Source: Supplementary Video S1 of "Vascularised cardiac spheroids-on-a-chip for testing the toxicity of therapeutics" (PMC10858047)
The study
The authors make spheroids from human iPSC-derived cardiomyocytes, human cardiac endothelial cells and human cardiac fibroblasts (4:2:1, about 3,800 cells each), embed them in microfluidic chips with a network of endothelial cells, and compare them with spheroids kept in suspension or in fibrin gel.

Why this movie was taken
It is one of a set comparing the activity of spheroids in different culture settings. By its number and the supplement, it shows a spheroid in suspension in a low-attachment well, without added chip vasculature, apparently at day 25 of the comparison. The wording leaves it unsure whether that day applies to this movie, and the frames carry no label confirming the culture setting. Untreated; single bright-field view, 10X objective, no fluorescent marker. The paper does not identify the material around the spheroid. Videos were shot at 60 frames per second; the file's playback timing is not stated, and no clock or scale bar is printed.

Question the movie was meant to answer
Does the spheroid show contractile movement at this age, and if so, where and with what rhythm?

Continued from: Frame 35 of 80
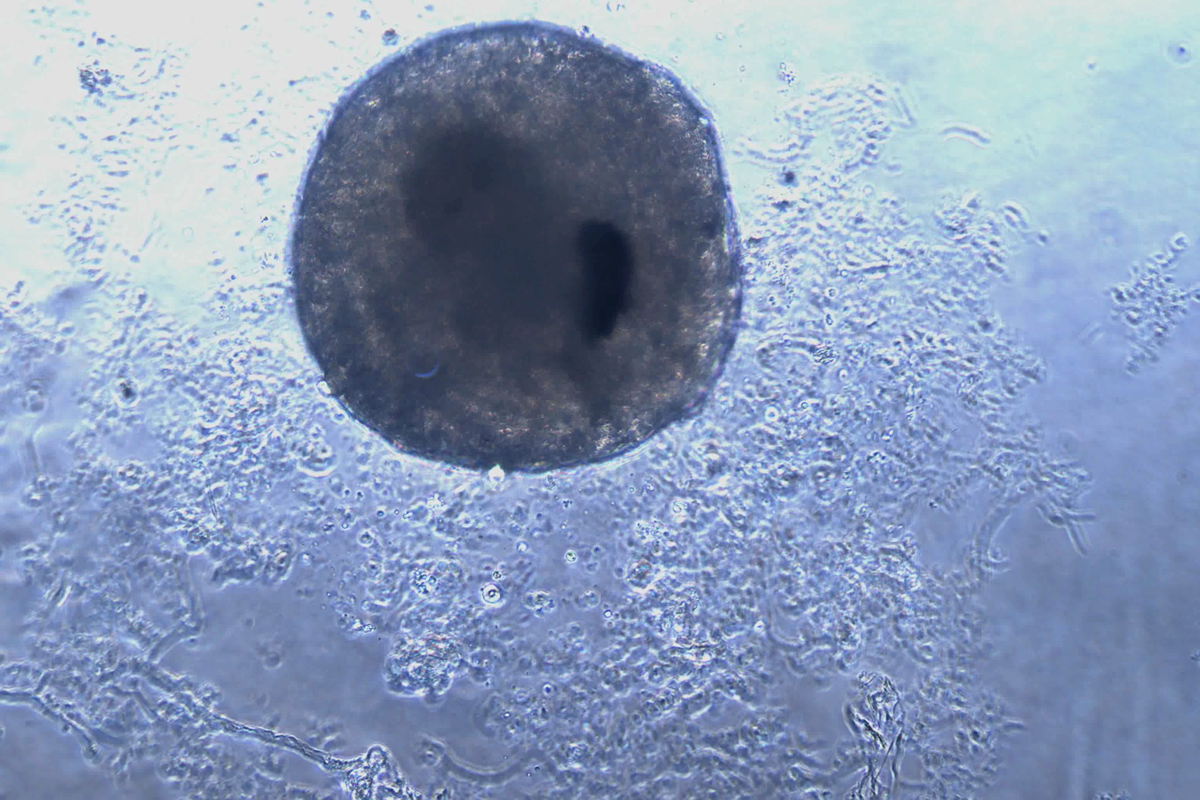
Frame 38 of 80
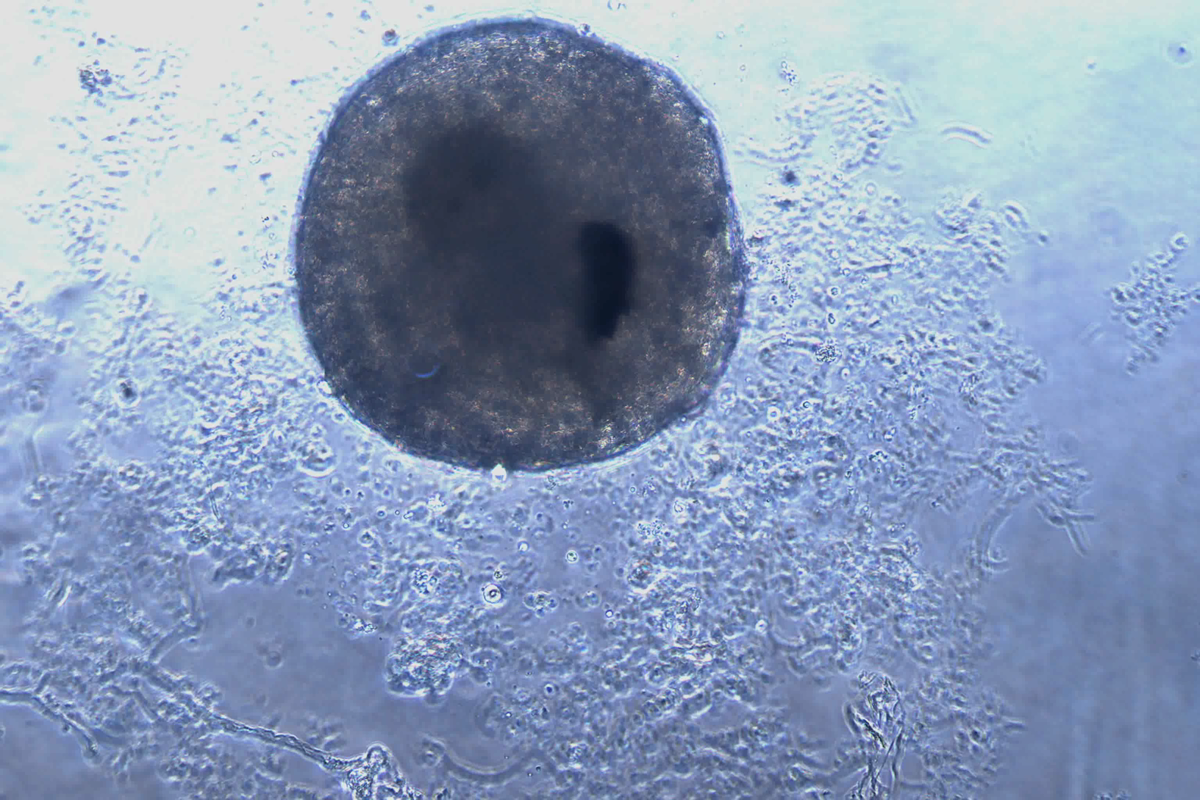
The cardiomyocytes are finishing their third relaxation, and the spheroid is settling towards its resting shape. The upper margin rises a little further, the flank away from the dense patch draws in slightly, and the opposite flank eases outward as the shoulder above it rounds. These movements are much smaller than the preceding recoil and fade by the last step, while the surrounding debris stays put. The bead on the lower margin shifts slightly with the tissue, which supports its attachment.

A fast recoil with a slow tail has now followed all three contractions. Most crossbridges have probably detached, leaving viscous matrix and cell contacts to complete the recovery, although a slow final fall in calcium could look the same. The upper margin has caught up with the rest, so its earlier lag again appears temporary. No new contraction has begun; pacemaking cells may be depolarising towards the next beat, but bright-field cannot show this.

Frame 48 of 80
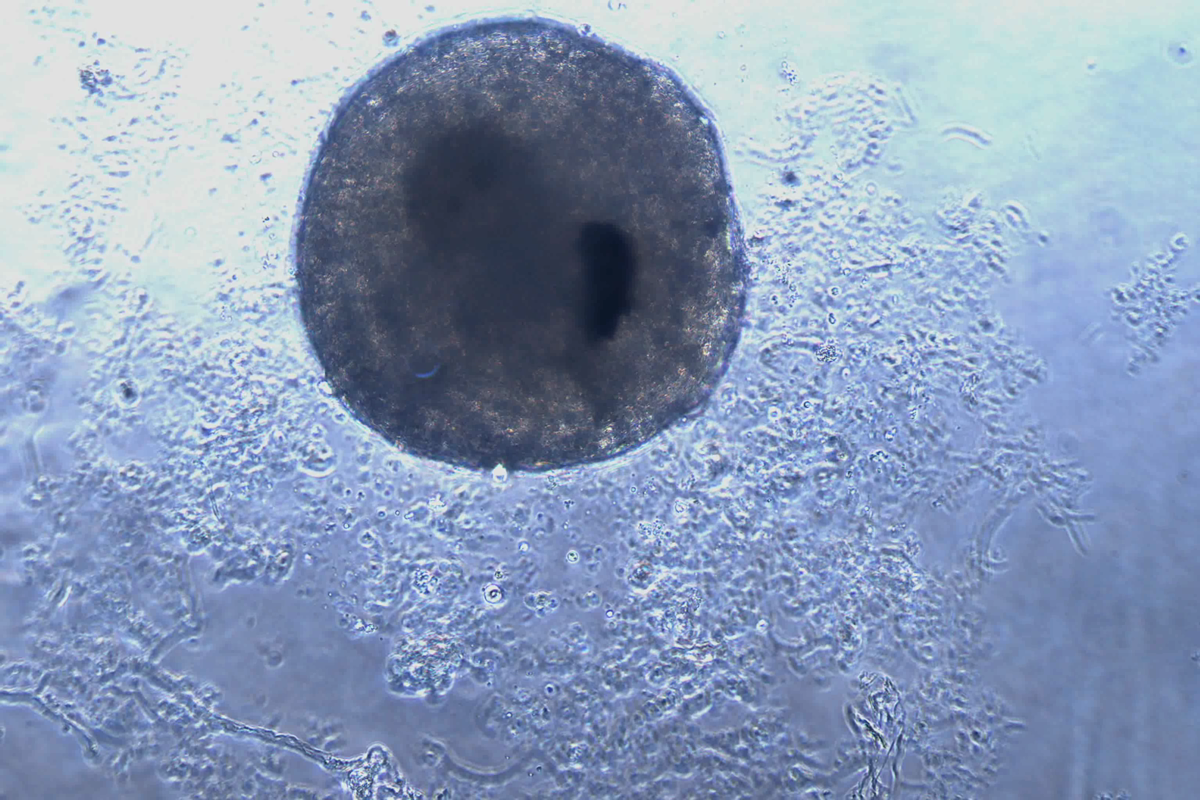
The cardiomyocytes remain at rest and have not started the fourth contraction that the earlier spacing predicted around frames 45 to 46. The upper margin, both flanks and the dense patch hold their relaxed positions, and the interior texture stays sharp throughout. Because earlier beats took several frames to recover, a full contraction of similar size is unlikely to have been missed.

The third interval is therefore already at least 12 distinct frames, against 10 and 10 before, so the regular rhythm of the first three beats has not continued. Immature pacemaking cells commonly vary from beat to beat, because slow depolarisation depends on small currents and partly random calcium release. A slower approach to threshold is probable here, but a shift of pacemaker or an impulse that failed to spread could also delay the beat. The repeated frames keep their steady cadence through the pause, so they do not account for it. The next onset should show whether this is a modest delay or a skipped beat.

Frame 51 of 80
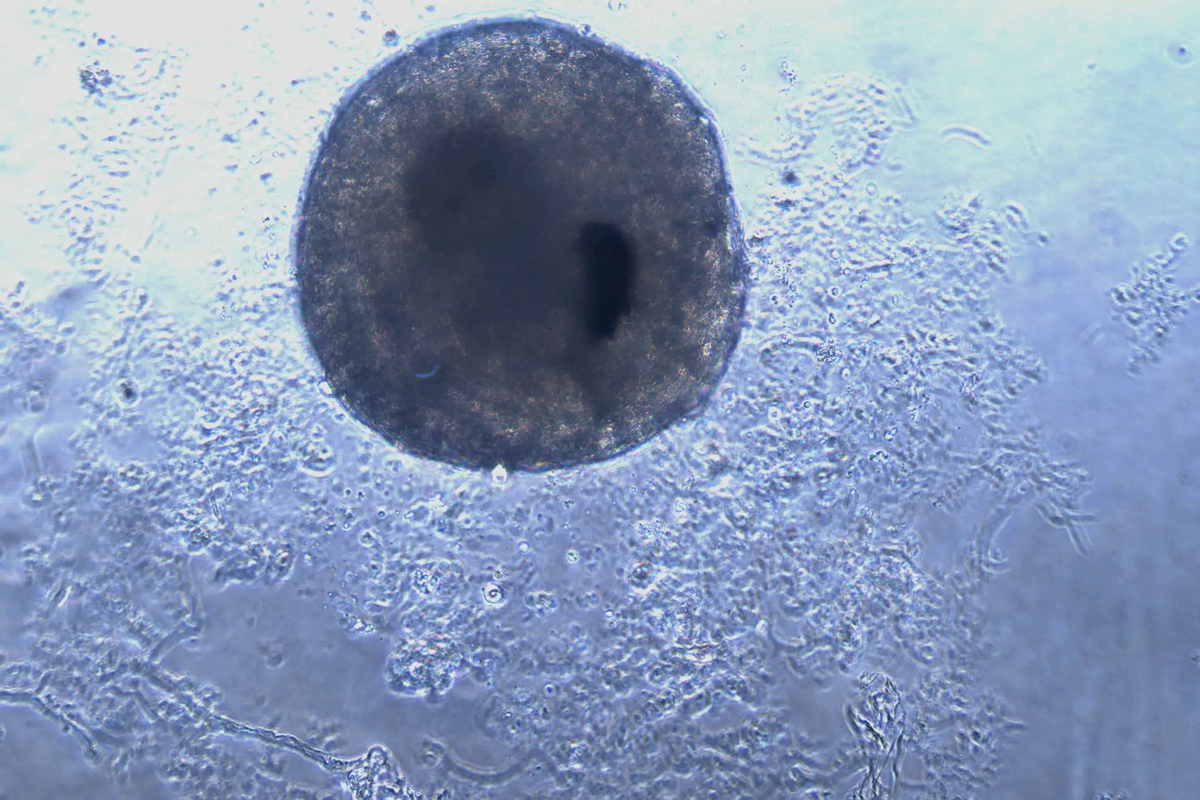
The cardiomyocytes appear to be starting a contraction at the very end of a still rest. At frame 51 the lower margin and the flank beside the dense patch ease outward together, and the patch edges toward the upper margin. The movement is only about a twentieth of the upper margin's usual excursion, but it clearly exceeds the frame-to-frame variation at rest. Material just below the tissue also begins to be drawn along. The upper margin has not moved and the far flank has barely done so.

The first beat opened with a similar pattern, so this is more likely the start of a beat than an isolated twitch, although one frame cannot show that it spreads. Shortening therefore seems to become visible first on the side carrying the patch. That could mean earlier activation there, stronger or less restrained myocytes, or simply a margin that is easier to displace. The third rest has lasted about half as long again as the first two, so pacemaking cells probably approached threshold more slowly, or a different group has taken the lead. The steady resting shape until now also argues against lingering contracture.

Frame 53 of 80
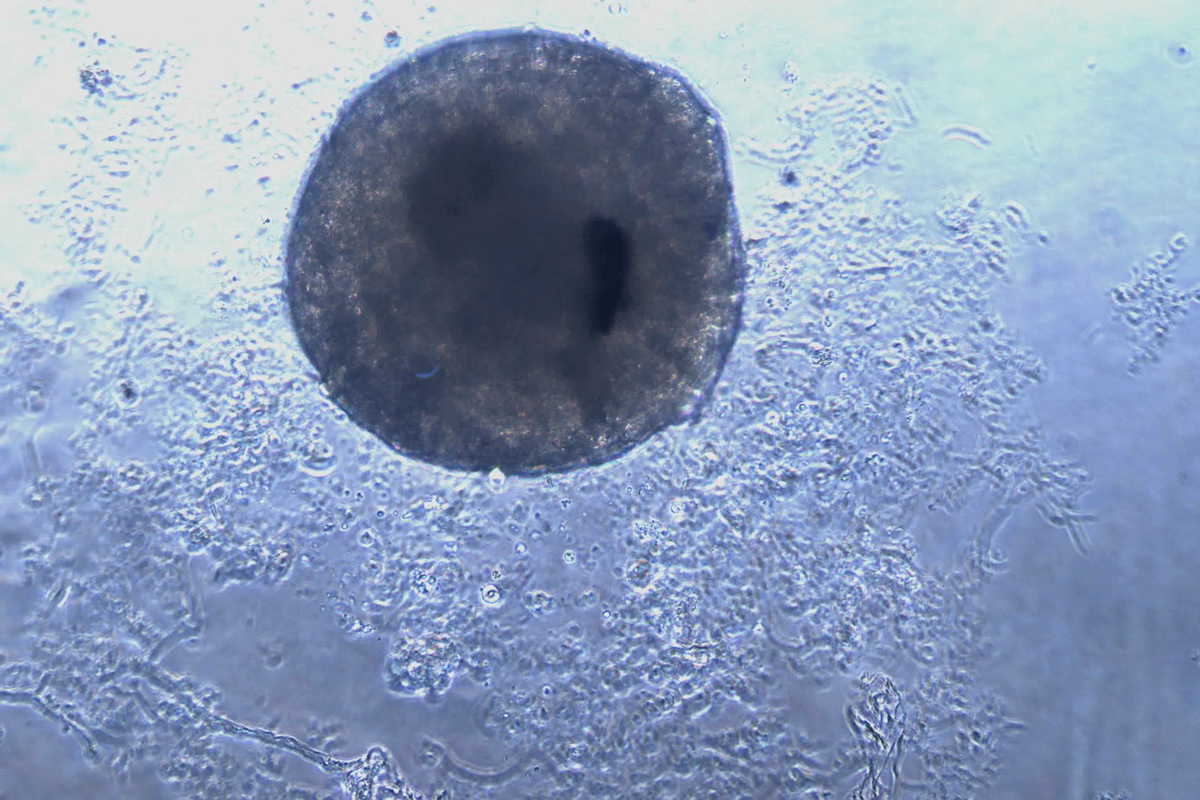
The cardiomyocytes are now in full contraction: the small movement on the patch side has spread into a fourth beat. The spheroid repeats its earlier deformation: the upper margin drops inward, the flank away from the dense patch bulges and the lower margin pushes slightly down. The dense patch narrows and moves toward the upper margin, the shoulder is pushed into a blunter corner and the nearby lower flank puckers, while the distant debris stays fixed.

This beat ends an interval of 15 distinct frames, against 10 and 10 before. One silently blocked impulse at the visible pace should have given 20, so a slower approach to threshold or a shift of pacemaker seems more likely. A blocked impulse that also reset the pacemaker, or a hidden pacemaker firing faster than the visible beats, remains possible. The upper margin again moves by about 3% of the spheroid's height, so the longer rest has not visibly strengthened the beat. The similar deformation suggests that much the same tissue was recruited with similar mechanical constraints, so the timing varied more than the contraction pattern. Recoil has yet to appear.

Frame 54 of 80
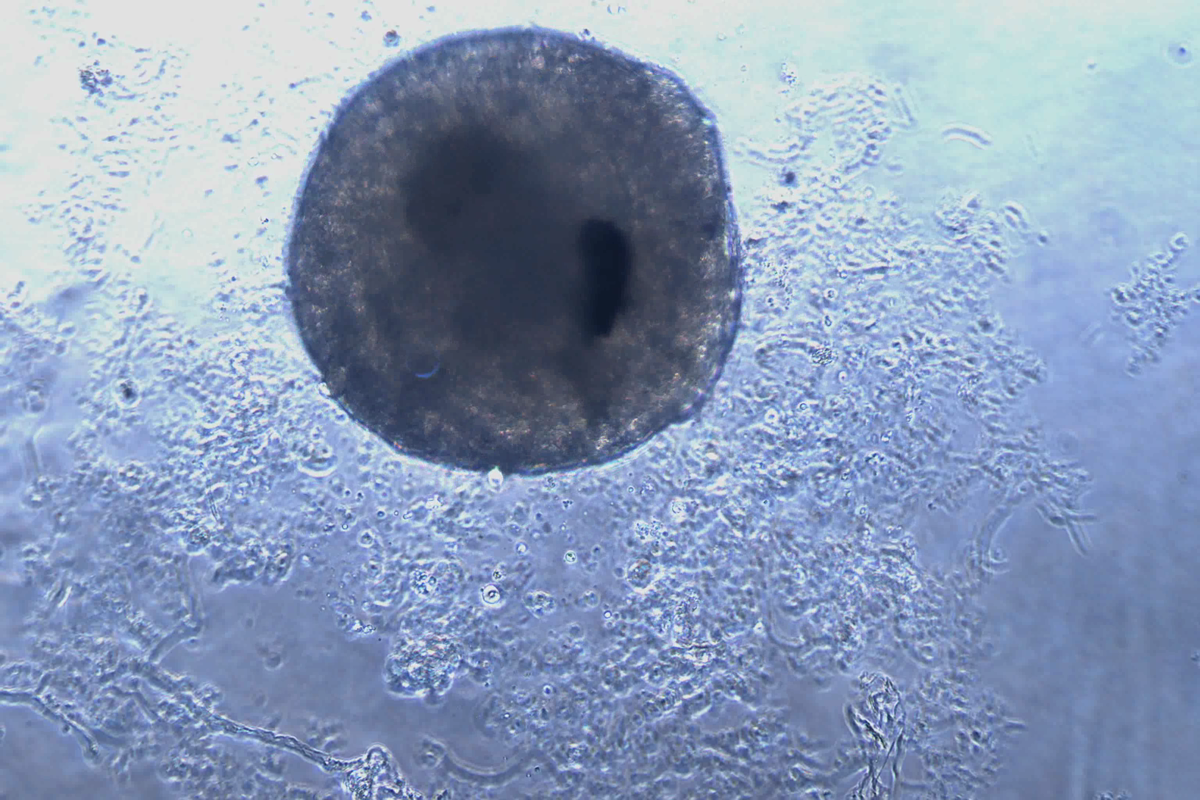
The cardiomyocytes are probably near the turning point of the fourth contraction, with some regions already recoiling while others may still be shortening. The flank away from the dense patch draws in slightly and the lower margin retreats a little. The dense patch broadens toward the core and shifts away from the upper margin, so the tissue between them has begun to lengthen. The upper margin has barely risen, and the shoulder beside the patch moves inward.

This mixed state also appeared early in the second and third recoils, so its return after a longer rest supports a stable regional difference rather than a chance lapse in coupling. Local calcium removal, activation order or matrix stiffness could each produce it, as could tissue shifting along the viewing axis. The variable pause has therefore not visibly altered how the beat unfolds, as expected if pacemaking sets its timing while tissue structure shapes its movement. Full relaxation still requires the upper margin to return.

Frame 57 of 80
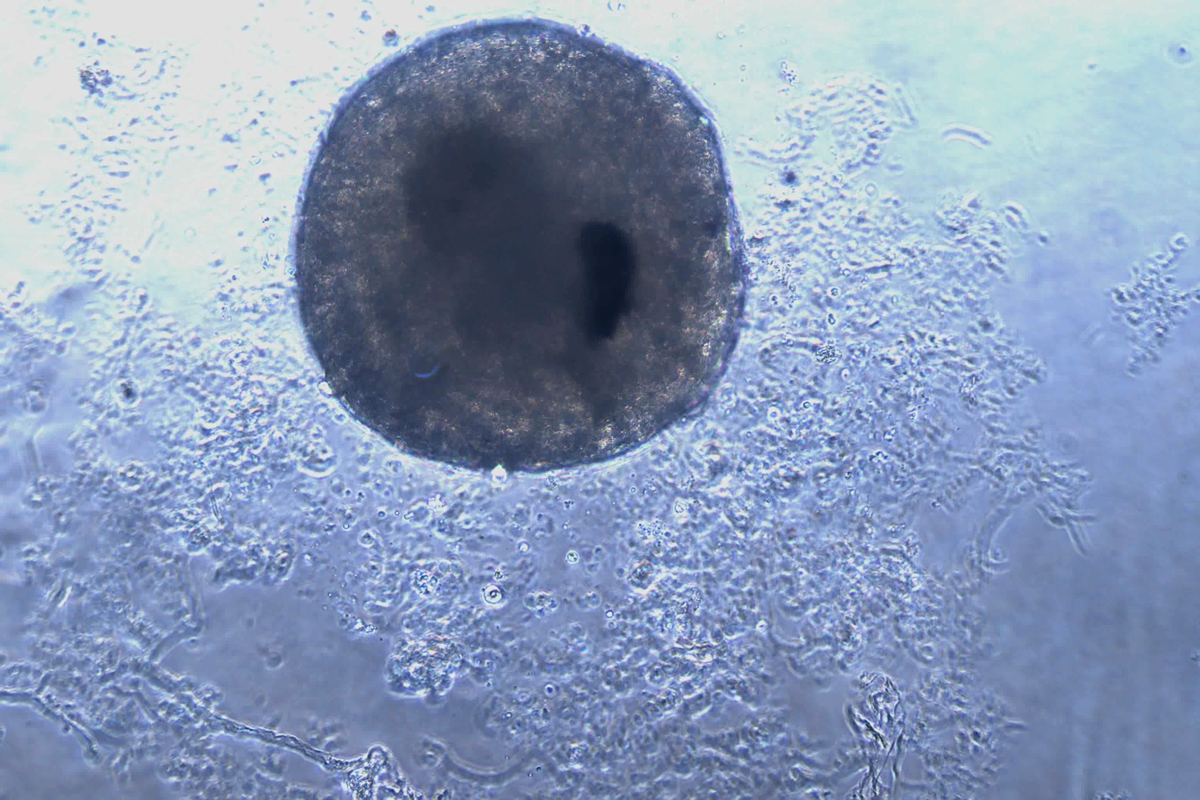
The cardiomyocytes are completing their fourth relaxation, and the upper margin now makes the outward return still missing at the turning point. Most of the recoil comes in the first step: the upper margin rises, the flank away from the dense patch draws in and the shoulder settles. The flank beside the patch then eases outward and the puckered lower flank rounds. Only smaller settling follows, while the interior texture stays sharper.

The fast recoil and slow tail therefore persist after the longest rest. In cardiac tissue, a longer pause can alter calcium release by giving channels more time to recover and changing the sarcoplasmic reticulum's calcium load. Any such change here was too small to alter the visible contraction or relaxation, though outline movement is a coarse measure of force or calcium. Because recoil takes about as many frames as before, it gives no sign that the frame pace changed during the pause.

Four contraction-relaxation cycles are now supported, with uneven timing. A next beat near frame 66 would suggest a return to the earlier pace; one near frame 73 would fit lasting slowing, though variable beating could produce it too.

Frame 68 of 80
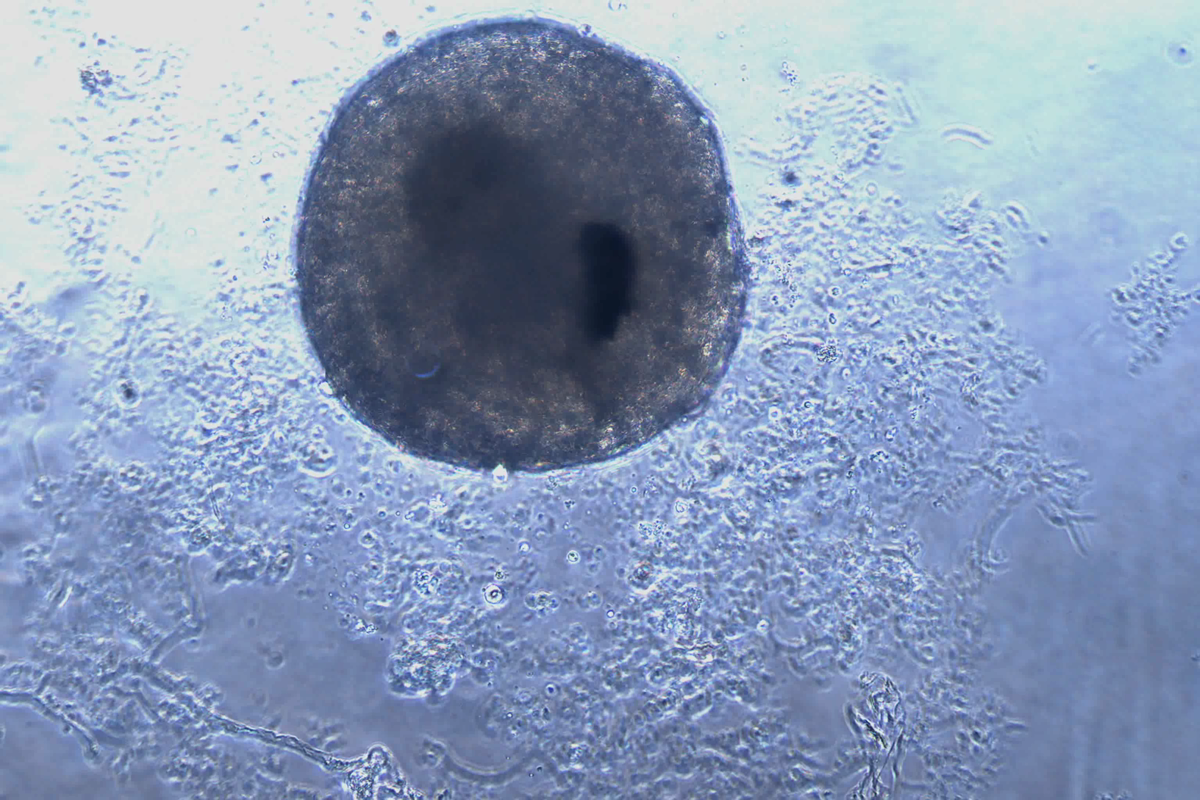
The cardiomyocytes are still at rest, and the fifth contraction has not come at frames 66 to 67, as a return to the earlier pace would have predicted. After at most slight settling from the fourth beat, the margins, the dense patch and the bead on the lower border hold their relaxed positions, with no visible local twitch. A full beat hidden between these views is unlikely, because earlier recoils took several frames.

This fourth interval has reached 11 distinct frames, just longer than the first two (10 each). One frame past is within sampling error, so this only leans toward slowing. Pacemaking cells may still be climbing to threshold more slowly, perhaps through weaker inward current or altered calcium cycling, or a slower group may now lead. An onset near frame 73 would match the third interval and fit lasting slowing, although variable beating could produce it too; one in the next few frames would point to beat-to-beat variability.

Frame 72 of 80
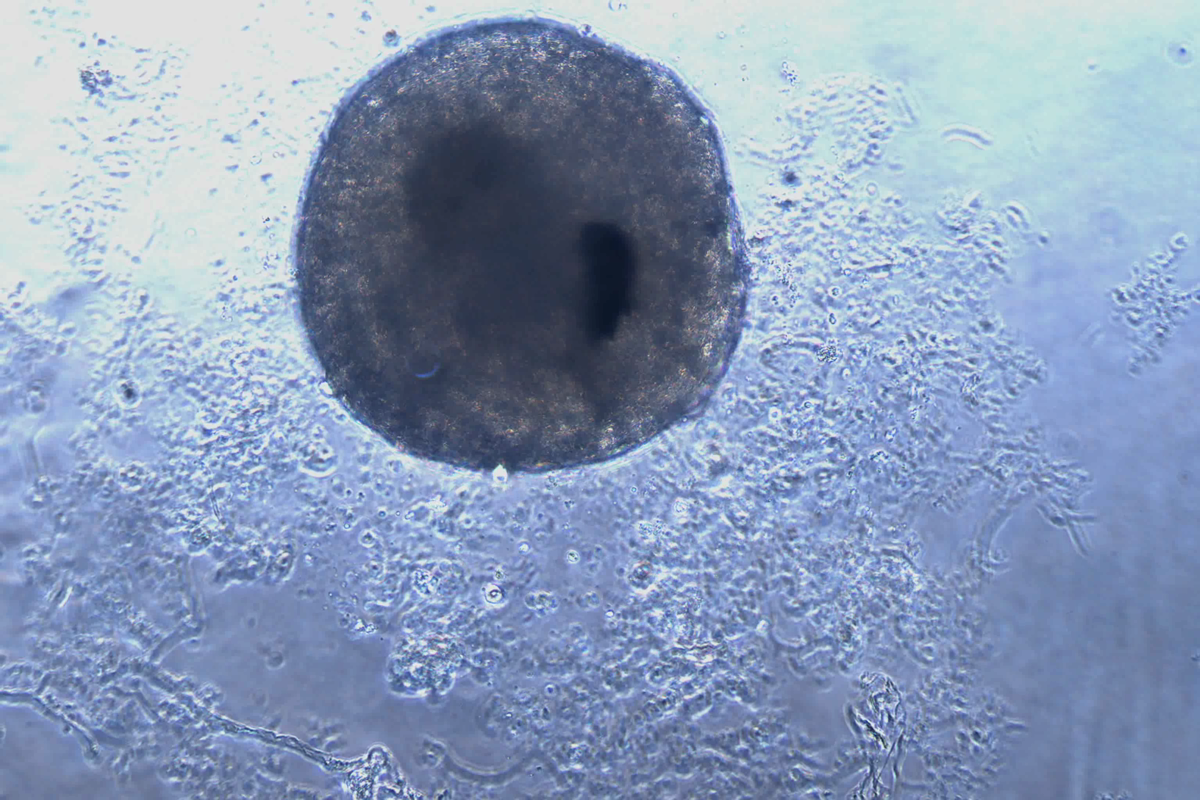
The cardiomyocytes stay at rest through most of this interval and then show the first sign of a fifth contraction. In the last frame the lower margin and the flank beside the dense patch ease outward and the patch edges toward the upper margin, while the upper margin has not moved and the far flank has barely done so. Material just below the tissue also begins to move. The movement is small, about a twentieth of a full upper-margin excursion, but no such step appeared during the rest.

The fourth beat opened in the same way, so this is probably an onset rather than an isolated twitch. Its recurrence suggests that shortening first becomes visible on the patch side, through earlier activation, stronger myocytes or less resistance there.

Measured between these first movements, the fourth interval is 15 distinct frames, the same as the third, against 10 for each of the first two. Two matching long rests after two matching short ones make a single delayed beat less likely and strengthen the case for a slower pace, though four intervals cannot exclude irregular beating. Pacemaking cells may now reach threshold more slowly, or a slower group may have taken the lead; bright-field shows neither.

